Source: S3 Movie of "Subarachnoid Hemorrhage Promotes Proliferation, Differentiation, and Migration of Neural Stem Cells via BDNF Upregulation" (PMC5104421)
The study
The authors use a rat model of subarachnoid hemorrhage (SAH, bleeding around the brain) to study neural stem cells of the subventricular zone. They also test, on cultured rat fetal neural stem cells, the effects of cerebrospinal fluid (CSF) from SAH rats and of the growth factor BDNF.

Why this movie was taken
It is the BDNF condition of a time-lapse set, compared with an untreated culture (S1 Movie) and a culture given CSF collected 7 days after SAH (S2 Movie). The printed caption does not name the treatment; it comes from the main text. Neurospheres (balls of neural stem cells) were grown from the telencephalon of day-15 Wistar rat embryos. Recombinant human BDNF was used at 5 pg/ml, set to match the BDNF in 0.5% CSF. Single greyscale panel, apparently transmitted light, with no fluorescent marker. No clock or scale bar is visible in the frames supplied; frame interval, total duration and scale are not given in the main text.

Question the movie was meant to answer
How do the cells in and around a neurosphere behave over time with BDNF, and do they change position?

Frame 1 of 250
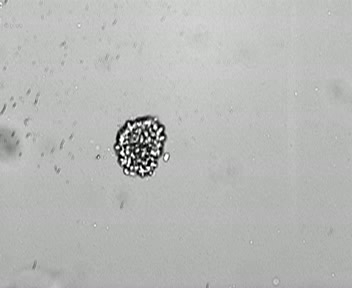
A neurosphere is a clonal or aggregated ball of neural stem cells and their progeny, here from the embryonic rat telencephalon. Its cells stay together through cadherin-based contacts and the matrix they secrete, and growth factors such as EGF or FGF2 usually keep them dividing. In other neurosphere cultures, once the sphere grips a substrate, cells at its rim extend processes, pull on integrin adhesions and crawl outward, often along radial glia-like fibres, while the sphere flattens. BDNF could favour this by activating the receptor TrkB, which signals through PI3K-Akt, MAPK and PLCγ to survival, differentiation and the motile cytoskeleton. The dose here, 5 pg/ml, is far below the ng/ml range common in culture work, so any response would imply high sensitivity, and only the untreated movie can assign it to BDNF.

At the start the sphere is compact and unspread. Rounded, highly refractile cells crowd together and give it a scalloped rim, with no processes or migrating cells visible on the surrounding substrate. One bright, rounded body lies just outside the rim, probably a loosely attached or shed cell; a single frame cannot show whether it is alive, dividing or leaving. Whether the sphere has already attached is also unclear.

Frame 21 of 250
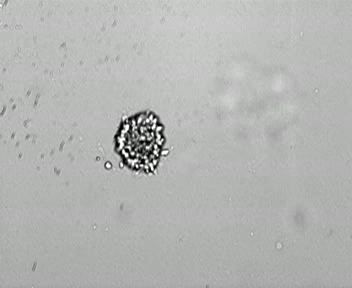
Cells at the rim are loosening from the sphere and probing their surroundings, while most of its cells stay tightly bound together. One rounded cell bulges from the rim by frame 4 and lies clear of it by frame 8, then stops and drifts slightly back. A thin strand joins it to the sphere around frames 11 to 14, so it probably left still tethered by a process or retraction fibre, whose tension could halt it. Its rounded shape suggests weak substrate adhesion; passive shedding remains possible.

The body noted outside the opposite rim returns to touch the sphere and elongates, which makes a living cell more likely than debris. A pale, swollen bulge at the lower rim persists from about frame 4 to 14, then disappears; this could be blebbing or a swollen, dying cell. By frames 18 to 21, fine projections fringe the rim, probably actin-driven protrusions beginning to seek adhesion. The sphere has not clearly spread, and a BDNF effect cannot be inferred from this movie alone.

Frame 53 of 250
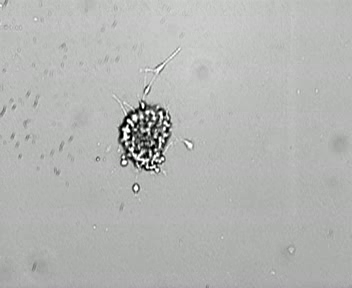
Individual progenitors are now leaving the sphere by active crawling, a clear step beyond the rim probing seen earlier. The first emerges by frame 26 with branching protrusions and moves outward, trailing a thin process to the sphere. After about frame 42 its body slows while a long leading process extends and a side branch forms. Actin and microtubules probably drive this extension ahead of body movement, as in migrating neural precursors.

A second cell follows, its spindle-shaped body lying along the first cell's trailing process by frame 48, probably using it as an adhesive guide.

Movement is not only outward: of two cells that separate on one flank, one stays out, while the other moves back to the rim and is probably reabsorbed by frame 53. The early rounded cell also regains the rim, and another appears outside the lower rim. Cell–cell adhesion thus still competes with substrate grip, and the sphere remains compact.

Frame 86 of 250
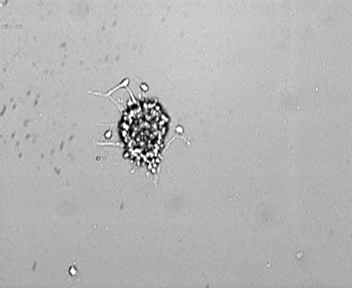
Progenitors keep extending processes and changing direction, but adhesion to the sphere still limits dispersal. The lead migrant withdraws its long outward process by frame 69, while its side branch lengthens and its body moves back toward the sphere. By about frame 78 this branch meets a process from the neighbouring rim, and the two stay joined to frame 86. Probably, actin and microtubule growth shifted to the better-anchored branch as the old front lost grip; tension in the trailing process may also have pulled the body back.

The follower returns along that trailing process to the rim, so the process offers a route both ways. The cell below the sphere also rejoins it by about frame 69. The flank cell instead stays out and becomes clearly bipolar, with one process toward the sphere and another outward; shape alone cannot show neuronal differentiation.

Another cell bulges from the upper rim around frame 71 and is clear of it by 76. A further cell leaves the lower left rim at frame 76 with a short process, rounds up and moves along the left flank to frame 86, so it stays close to the sphere and probably grips weakly. A branched cell at the field's lower edge suggests some arrive from elsewhere. The sphere remains compact.

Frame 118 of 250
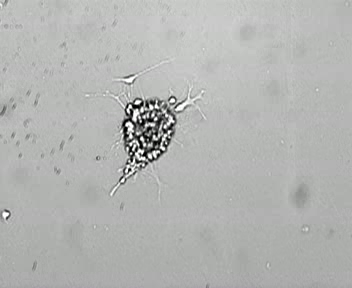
Cells now begin leaving the sphere together as well as singly. From about frame 102 the lower pole narrows, and by frame 118 several cells form a tapered stream ending in a thick leading process. Traction at this tip is probably drawing out neighbours still joined by cell–cell adhesions, resembling the chain migration known in subventricular zone neuroblasts; marker-free shape cannot establish their identity.

At the upper rim, branched protrusions spread around frame 102, before an elongated cell body emerges behind them by frame 113, so substrate probing precedes body movement. The lead migrant reverses polarity, losing its old front and sending a long process the other way, probably by rebuilding its cytoskeleton around newly anchored contacts.

Departure remains reversible: the bipolar flank cell rejoins the rim by frame 102, and rounded cells above make short excursions and return. The isolated lower cell elongates, crawls away and rounds up again, showing that motility does not require sphere contact.

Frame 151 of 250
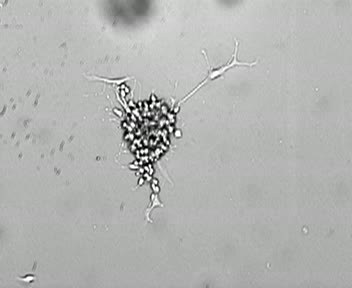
Migration is now organised along a few anchored routes, while the sphere itself stays almost where it was at frame 118. At the lower pole the stream first loses its leading process and bunches by frame 123, then sends a new one in a different direction by frame 129. Cell bodies follow only after this process lengthens, and by frame 151 they lie in single file behind a branched tip. A firmly gripped front probably pulls neighbours and gives them a track, which strengthens the resemblance to chain migration, but its pull does not visibly shift the sphere's body.

The cell at the upper rim opposite the lead migrant resolves its branches into one dominant leading process. Its body then glides far outward, still tethered by a taut trailing process, and the tip branches again, probably to sample adhesion before the next advance.

Rounded cells also line up between the sphere and the lead migrant, which shortens by frame 145 and repolarises by frame 151. Other rounded cells return to the rim. The isolated cell keeps crawling, briefly becoming bipolar.

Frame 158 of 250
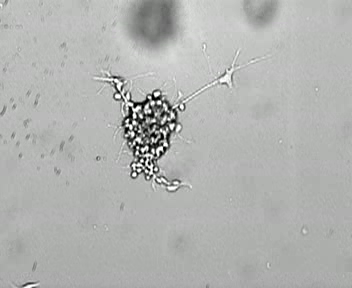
The chain at the lower pole loses its foothold and starts again in a new direction, so its route depends on grip at the front. Through frame 155 the lead cell keeps a forward process. By frame 156 this has gone, and the chain has shortened and swung to the other side with a blunt tip. By frame 158 a new leading process extends while the follower cells stay in file. Such a swing fits a front held under tension that detached, with cell–cell adhesions keeping the followers joined. Active turning is also possible, because the swing falls within one imaging step (each new picture lasts two or three frames) and its course is unseen.

The upper migrant's body advances into its branch point and becomes angular. It lengthens its outermost branch and adds a short side protrusion, probably moving the nucleus up before choosing among fronts.

The lead migrant shortens its old front while a fine process grows from its side over the sphere. A rounded cell off the left flank moves out, then ends up beside the strand leading to it.

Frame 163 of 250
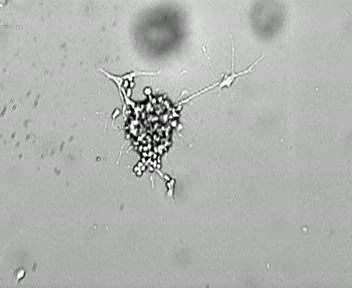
The chain at the lower pole fails again at its front, while the cells behind stay joined. Its leading process grows long and straight by frame 161, but by frame 163 it has gone and the chain has swung to point away from the sphere, with its cells bunched behind a short new tip. Fast extension thus does not secure advance; the process probably lacked enough adhesion to bear the pull. The switch is complete within one imaging step, so withdrawal and turning cannot be ordered.

The upper migrant's body makes no clear progress. Its side branch lengthens while the outermost one shortens and bends and the body loses its short protrusion, as if the branches compete for cytoskeletal supply and grip.

The lead migrant spreads into a forked front, with rounded cells gathered in its crook, so it probably offers them an adhesive site. The rounded cell off the left flank becomes spindle-shaped by frame 161, then separates from that strand and moves back along the sphere's flank. A rounded cell near the upper migrant's strand is no longer distinct by frame 163, probably reabsorbed. The far-corner cell is out of view at frame 161 and back by 163, so it crosses the field's edge freely.

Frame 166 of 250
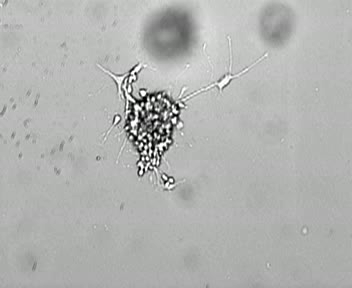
Follower cells are now advancing along the lead migrant. The rounded cells that sat in its crook have lengthened and lined up along one arm of the fork, with a thin process ahead of them, while the other arm stays extended. This supports the earlier guess that the lead migrant offers an adhesive route, though its arm may also have been bent or replaced by the followers' own processes.

At the lower pole the chain pulls back again and its cells bunch, but a fine process already extends sideways, consistent with repeated probing after weak grip. The left-flank cell now sends a long process outward, although its body barely moves, so extension again precedes any advance.

The upper migrant's outermost branch straightens and lengthens again, so its earlier shortening was temporary; its body becomes smoother without moving outward. The cell in the far lower corner is gone again; having just crossed the field's edge and returned, it has most likely crawled out of view rather than detached. All these changes fall within a single imaging step, so their intermediate stages are unseen.

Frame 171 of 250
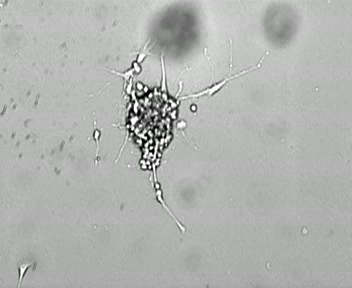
Cells now advance on several fronts, and process extension again comes before body movement. The left-flank cell moves outward along the process it sent earlier and becomes bipolar, with no visible link to the sphere, so that process probably gripped well enough to pull the body. At the upper rim beside the lead migrant, the follower cells pass its fork in file behind a fan of fine protrusions, while the lead migrant's other arm thins. This suggests that the followers' own front now provides much of the traction.

The lower chain recovers, re-forming by frame 168 and extending a long, straight leading process by frame 171, while its bodies advance about two cell widths. A new tapered process also grows from the upper rim. The sphere itself shifts about one cell width toward these upper outgrowths, which may be pulling it. The upper migrant becomes spindle-shaped and slips slightly back as its trailing strand bows; the approaching sphere could slacken that strand, so elastic recoil need not explain the slip.

A rounded cell leaves the right rim without visible processes, possibly by weak adhesion. A spread cell appears in the far lower corner, favouring the earlier idea that the missing cell crawled out of view, although it could be another.

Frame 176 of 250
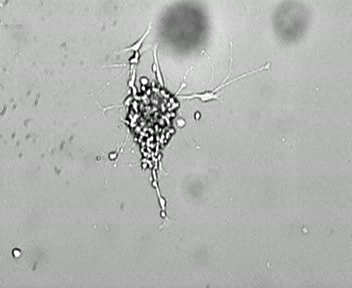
Cells now follow through on two outgrowths, but rapid front loss still limits net dispersal. At the upper rim, the follower chain moves outward and straightens behind a cell with a longer forward process. The lead migrant's side arm is now faint, which supports the idea that the followers' own front carries the pull. Beside them, a small cell body appears partway along the tapered process, probably moving along it.

The lower chain loses its long leading process by frame 173, leaving a short, branched tip, yet its bodies end about two cell widths farther from the sphere. The front probably held long enough to pull them forward, unlike in earlier collapses.

The upper migrant slides farther back while its branches persist, bowing but still reaching outward, as if their tips grip while trailing tension wins. It also sends out a short new protrusion.

The flank cell retracts both processes and moves along the sphere's flank toward the lower pole, where it rounds up against a process from the rim. The far-corner cell also rounds, through detachment or perhaps mitosis; no division is visible.

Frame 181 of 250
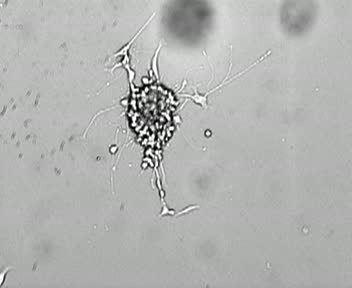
The lower chain repeats its cycle of fast extension and loss of grip, but this time its front does not simply withdraw. A long, straight leading process forms by frame 178 with the cell bodies in file behind it; by frame 181 the chain's tip is a spread, angular cell set slightly back, with a process turned sharply sideways. The front probably released while a side contact held, redirecting the chain, although that process may belong to a second cell.

The follower chain at the upper rim lengthens its forward process, while its leading body spreads among several side branches, widening its anchorage. The neighbouring tapered process lengthens, then shortens. The upper migrant slips farther back and becomes angular, while its outermost branch stays extended and straight, consistent with opposing pulls from tip and sphere. A left-rim process grows much longer.

The far-corner cell elongates again and nears the field's edge as a single cell, favouring temporary detachment over mitosis for its rounding.

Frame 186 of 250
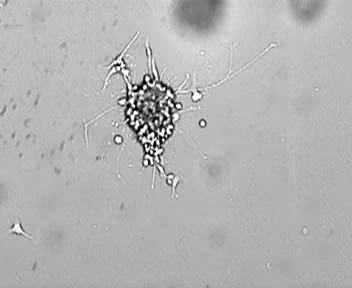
The lower chain again turns its front but fails to keep its ground. By frame 183 the sideways process is gone and the chain points straight outward, which weakens the earlier idea that a side contact was redirecting it. By frame 186 it has shortened sharply, its tip cells bunched closer to the sphere but still linked, probably because the front released under tension.

The upper migrant grows a short process from its body by frame 183, then loses it and rounds up by frame 186. Its long outermost branch stays extended with a spread tip, so the body probably lost grip while that tip held; entry into mitosis is possible, but no division is visible.

Other cells gain ground. Along the tapered process at the upper rim, a cell body now lies farther out behind a thin tip, supporting movement along it. The neighbouring follower chain shortens its forward process and bunches. The left-rim process extends around a sharp bend, then partly retracts. The far-corner cell, or another like it, crawls into the field and becomes multipolar.

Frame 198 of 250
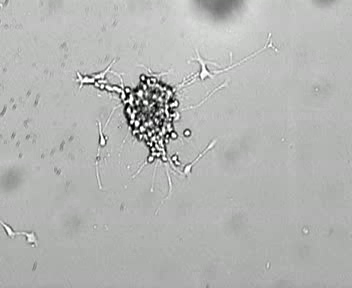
Proliferation now joins migration: the far-corner cell almost certainly divides. It is spread until frame 190, rounds into a smooth, bright sphere from 191 to 195, becomes two-lobed at 196, and by 198 two spread cells lie joined by a thin bridge. That sequence fits mitotic rounding and cytokinesis; chromosomes are not visible, but no second cell is in view just before the two lobes form at the sphere's position.

The upper migrant, by contrast, regains its spindle shape by frame 188 and advances as a single branched cell with a forked outer tip, so its rounding was not mitosis but probably a brief loss of grip.

The follower chain swings sideways around frame 192, then lengthens in file behind a broad new tip. The lower chain re-extends but loosens: its lead cell becomes spindle-shaped, linked back by only a thin strand, with rounded cells left behind. At the upper rim, the cell body slides back along its tapered process between frames 192 and 196, before the process itself disappears. The rounded left-flank cell elongates beside the rim's process, probably regaining adhesion there.

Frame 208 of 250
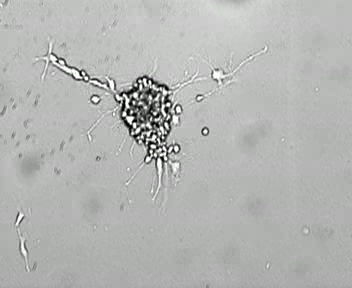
Collective and single-cell migration both advance at the upper rim, while the lower chain loses its leader. The follower chain lengthens steadily and straightens, its cells in file behind a tip that by frame 208 spreads into a crown of fine processes. Traction spread over several contacts may explain why this front holds.

The lower lead cell drops its long process by frame 201, then flattens into a ragged, angular shape. This may be loss of polarity or early damage. A thicker process meanwhile extends straight out from the pole.

The upper migrant's body moves outward and rounds, its outer fork reduced to one tip. By frame 206 a small cell body lies along the right-rim process, probably having moved out along it.

The left-flank cell leaves its neighbouring process and rounds by frame 208, so the earlier regained adhesion was temporary. The far-corner pair become two distinct elongated cells in line, compatible with daughters separating after division, though one was briefly out of view.

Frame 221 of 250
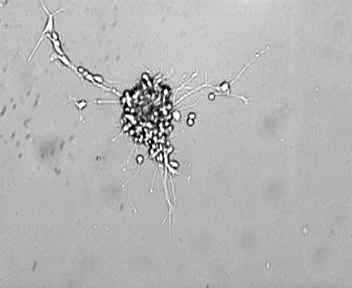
The follower chain keeps its grip and advances farthest, now led by a strongly polarised cell. Its crown resolves into a few long processes by frame 215, then the lead body moves outward and turns, so the chain bends and its cells stretch into two clusters still joined by a strand. Probably one contact won most of the traction.

At the lower pole, the ragged cell becomes spindle-shaped and sends out a forked process by about frame 215, so my suggestion of early damage looks wrong. It then retracts toward the pole, while long parallel processes extend outward without bodies following.

The upper migrant shortens to an oval by frame 216 and is a smooth sphere by 218, while its processes persist. This fits entry into mitosis, as in the far-corner cell, though no division is visible yet. The small cell beside it at frame 221 is not a daughter: it was already moving along the neighbouring right-rim process and has now reached the migrant.

Beside the right rim, a departing cell meets the free rounded cell, so that doublet is contact, not division. The left-flank cell moves outward and branches. The far-corner pair separate and leave view.

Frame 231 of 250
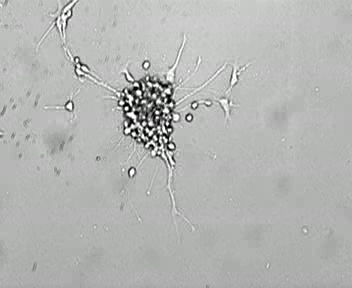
The upper migrant most likely divides, and its progeny return to migration. Its smooth rounded body gives way to a cluster by frame 223, and by frame 226 two spread cells part, one spindle-shaped, one multipolar. The small cell beside them stays distinct throughout as a third body. Processes persisted through rounding, as reported for dividing radial glia, though no chromosomes are visible here.

The follower chain's leader crawls out of view and its front cells follow. Its rear cluster advances less, so the linking strand stretches, as if the front pulls harder than the rear can follow.

The left-flank cell loses its neighbouring rim process, sends protrusions in several directions by frame 223, then reduces them to a main outward process as its body moves away, probably selecting the best-anchored front.

A broad-based cell at the upper right rim extends a long process. At the lower pole, cell bodies retreat although a forked process persists, so outgrowth there still fails to carry them outward.

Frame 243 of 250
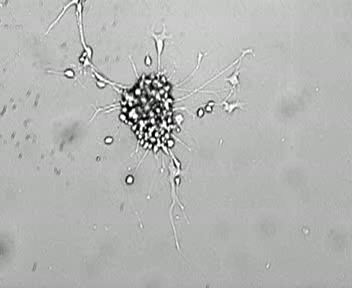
The sphere is now feeding more cells into its established routes, and at the lower pole cell bodies again follow a leading process. The forked process there persists; by frame 239 a body lies just beyond the rim, and by frame 243 two sit along it. Outgrowth at this pole carried bodies outward in the earlier chain too, so this resumes that behaviour after a pause, probably because the grip now lasts long enough.

The broad-based upper cell swings its body off the rim by frame 239, replaces its old process, and by frame 243 is well outside with a branched front and a straight trailing process. A neighbouring rim cell crawls out and by frame 238 has joined the follower chain's strand, short of the rear cluster, while another cell moves out along the same strand. This supports the idea that migrants provide an adhesive track.

The left-flank cell approaches this chain without clearly joining it. Another cell leaves the lower left rim and rounds up, probably weakly attached. The presumed daughters stay outside, separate and branched, while the small cell between them and the sphere moves back to two rounded cells.

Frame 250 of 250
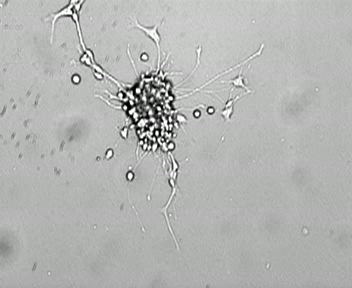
The culture ends with the sphere still compact but its cells still exchanging between rim and surroundings, so migration remains active and reversible. The broad-based upper cell gains most: its body moves farther out and turns into a triangular shape behind a sideways branched front, probably pulled by whichever contacts grip best. The follower chain's front draws back, as a spread, branched cell body returns to view while the cluster behind stays linked, consistent with unsteady traction.

At the lower pole, two bodies keep their place but the fork reduces to one main process, so its grip holds without further advance. The left-flank cell loses its outward process and rounds up, weakening the idea that it would join the chain. New cells and fine processes emerge along the rim. The presumed daughters stay separate, and the small cell probably moves back out against one of them by frame 247.

Cells clearly change position, singly and in chains, but without a time scale their speed is unknown, and attributing this to BDNF requires the untreated movie.

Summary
Neural progenitors in this sphere move between two states: held by neighbours through cell–cell adhesion, or pulling on the substrate through extended processes. The balance between them probably decides whether a cell leaves, stalls or returns. At frame 1 the sphere is compact, without visible processes. Its rim cells probe the substrate by frames 18 to 21, and the first progenitor crawls out by frame 26. Cells leave together from about frame 102, and by frame 151 a single-file chain and a long tethered migrant extend from the sphere. The lower chain repeatedly extends and loses its front (frames 155 to 186), whereas the upper follower chain holds and advances by frame 208. Its leader is about 1.8 starting sphere widths from the rim at frame 221 and leaves view by frame 226. Two cells outside the sphere most likely divide, around frames 191 to 198 and 216 to 226. At frame 250 the sphere is still compact, surrounded by chains, single cells and processes, with cells still leaving and returning.

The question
The movie answers the positional part clearly: with BDNF, cells around the sphere do change position. They crawl out singly (frames 26 to 53, 151, 243 to 250), advance in chains (frames 151, 171, 208, 221), and sometimes return to the rim (frames 53 to 118). Movement inside the sphere cannot be followed, because its cells overlap.

BDNF is not needed for cells to leave. In the untreated movie, processes are present at frame 1, single cells crawl out, followers use their strands, and a short file of cells forms at one sphere (about frames 140 to 172). The cells traced from its two central spheres stay within roughly one sphere width, so the BDNF chain reaches farther. The CSF movie shows the longest and most numerous outgrowths, beyond two sphere widths by frame 151. That order would fit a stimulating effect, and blocking BDNF with TrkB-Fc does shorten neuroblast displacement in brain slices (PMC4324876). But this is one BDNF sphere, and the three cultures differ in sphere size, starting stage and number of loose cells, with no common scale. The effect of BDNF therefore remains unproven. The chains resemble neuroblast migration, but no marker identifies the cells. New pictures arrive regularly, every two or three frames, so relative pace can be read; the missing time and length scales prevent true speeds.

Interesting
1. The sphere itself shifts by about two thirds of its starting width relative to fixed substrate marks, in steps: about a third by frame 101, almost none to frame 158, then nearly another third by frame 186. The second step coincides with the upper follower chain and tapered process extending in the same direction, so these may tow it. Towing cannot be the whole cause, because some shift precedes any extended process (by frame 21), and the chain and long tether of frames 118 to 158 did not move it. The shift is clear; the cause is a guess. Traction force microscopy, or laser cutting the tethers, would test it.

2. The upper migrant probably divides outside the sphere while its processes persist (frames 216 to 226), with the same sequence of rounding and respreading as the far-corner cell (frames 191 to 198). Motile cells may therefore still be cycling, and daughters could inherit established routes. I am fairly confident of division, less so of inheritance. Imaging a histone reporter with a membrane label, then staining for nestin and doublecortin, would test both.

3. Followers gather beside the lead migrant, then pass it (frames 151 to 171), and later cells join the same chain's strand (frames 238 to 243). Pioneers may provide an adhesive track. Cells also follow strands in the untreated movie, so this behaviour does not depend on BDNF. I am moderately sure of the following, unsure of the mechanism. Ablating pioneers, or blocking N-cadherin or PSA-NCAM, would separate guidance from coincidence.

